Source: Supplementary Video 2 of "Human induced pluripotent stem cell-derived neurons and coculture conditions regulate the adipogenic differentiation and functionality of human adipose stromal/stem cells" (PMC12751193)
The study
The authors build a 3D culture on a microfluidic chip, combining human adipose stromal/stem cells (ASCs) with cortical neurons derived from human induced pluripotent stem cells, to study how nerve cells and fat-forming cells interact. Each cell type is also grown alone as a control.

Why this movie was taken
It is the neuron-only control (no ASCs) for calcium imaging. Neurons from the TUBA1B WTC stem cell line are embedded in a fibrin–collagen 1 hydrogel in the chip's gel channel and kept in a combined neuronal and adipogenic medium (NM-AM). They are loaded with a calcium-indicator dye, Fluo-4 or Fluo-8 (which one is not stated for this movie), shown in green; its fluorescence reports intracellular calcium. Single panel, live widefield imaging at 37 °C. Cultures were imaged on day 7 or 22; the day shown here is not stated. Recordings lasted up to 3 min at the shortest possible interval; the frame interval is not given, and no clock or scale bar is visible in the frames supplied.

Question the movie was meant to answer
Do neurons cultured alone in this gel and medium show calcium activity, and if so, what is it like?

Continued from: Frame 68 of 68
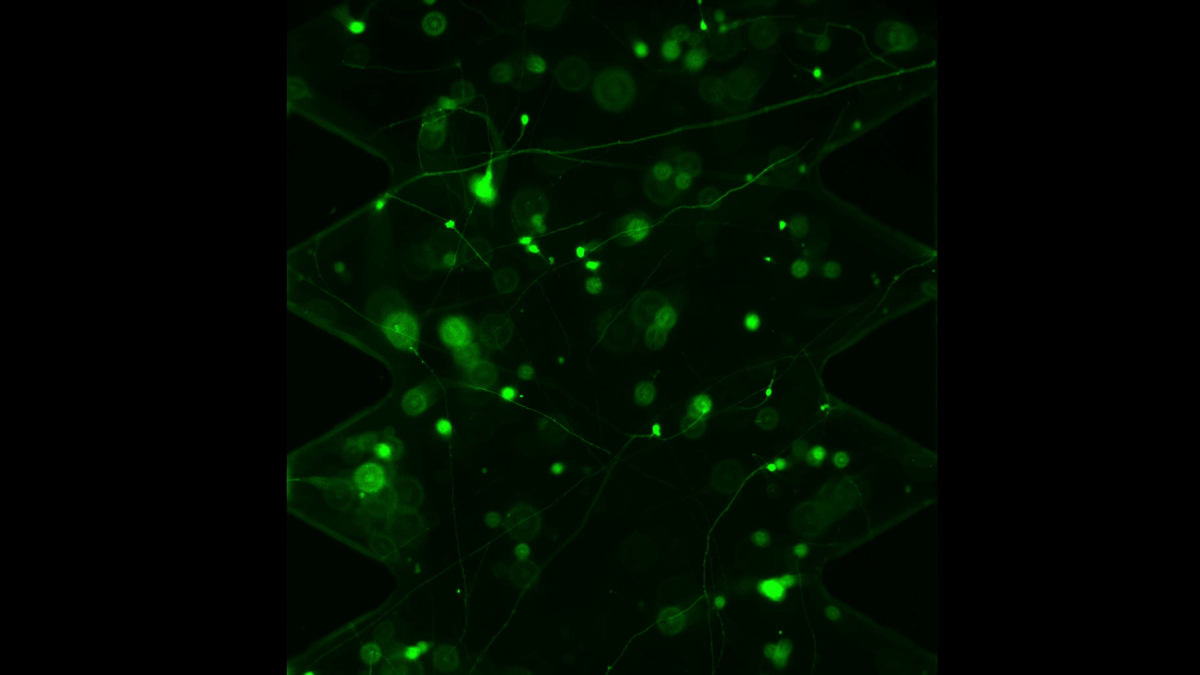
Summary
Human iPSC-derived cortical neurons, cultured without ASCs, have extended long neurites through the gel and show spontaneous calcium transients. Most rise within one to a few frames and fade over tens of frames, as expected when channels or stores admit calcium quickly and pumps and exchangers clear it slowly. Elapsed times are unknown, so timing is given by frame.

At frames 6 to 7, a process crossing the beaded lower neurite and another near the centre fire; the very bright lower-right cell follows at 8. A rounded cell at the upper edge rises by about 80 percent over frames 17 to 23, then declines slowly. A lower-edge cell, the lower-right cell again, a thin upper neurite and a mid-channel cell fire between 28 and 34, and then mostly clearance is seen until 43. Several separated cells and processes rise at 44 to 46, including two rounded cells that later fall. Repeats follow at 50 to 58, and a curving process beside the bright neuron doubles at 68, on a different path from the thin arch that brightened there by 50. Many somata hold steady throughout.

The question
Yes: neurons cultured alone show calcium activity in this gel and medium. It is sparse, local and mostly asynchronous, in cell bodies as well as neurites, and it often repeats in the same cell. The lower-edge cell jumps three times and the mid-channel cell twice. The rises single out individual cells and then decay while the thick neurite and many neighbours stay flat, so video compression, which blurs the finest neurites in the first frames, cannot explain them.

No burst across the culture appears. Cores of several of the brightest somata saturate, so their responses are underestimated. The movie does not prove that spikes cause the transients, because the interval is unknown and nothing was blocked; single spikes may be too small to see, since in brain slices even trains of stimuli changed Fluo-4 signal by only 1–3% [PMC11727817]. Cell identity is also unproven for rounded cells. It cannot show what ASCs change. In the ASC-only control, calcium typically rises and falls as smooth humps, with climbs lasting ten frames or more, but frame intervals may differ.

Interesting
First, the process crossing the beaded neurite rises along its sharply focused stretch within a frame, and the very bright cell it points toward rises about three frames later; at the third event the gap is five or six frames. It may be that cell's neurite, with slower filling of the soma, or a separate partner. Confidence in the order is high, in the link low. Filling one cell with dye and faster imaging, with tetrodotoxin and then cadmium, would test this.

Second, a short process beside the small lower-right soma rises near frames 11, 26, 44 and 60, and a pale cell in the upper right corner near 14, 30, 47 and 60. Such spacing suggests intrinsic pacemaking or store cycling. The repeats are clear but small, and the rhythm rests on few cycles. Longer recordings with blockers of voltage-gated channels, or thapsigargin for stores, would separate these.

Third, more events begin around frames 44 to 47 than a random shuffle usually gives, though the excess is modest and noticed after the fact. It may be the first sign of shared drive. Glutamate receptor blockers and repeat recordings on days 7 and 22 would show whether it is synaptic and grows with maturation.

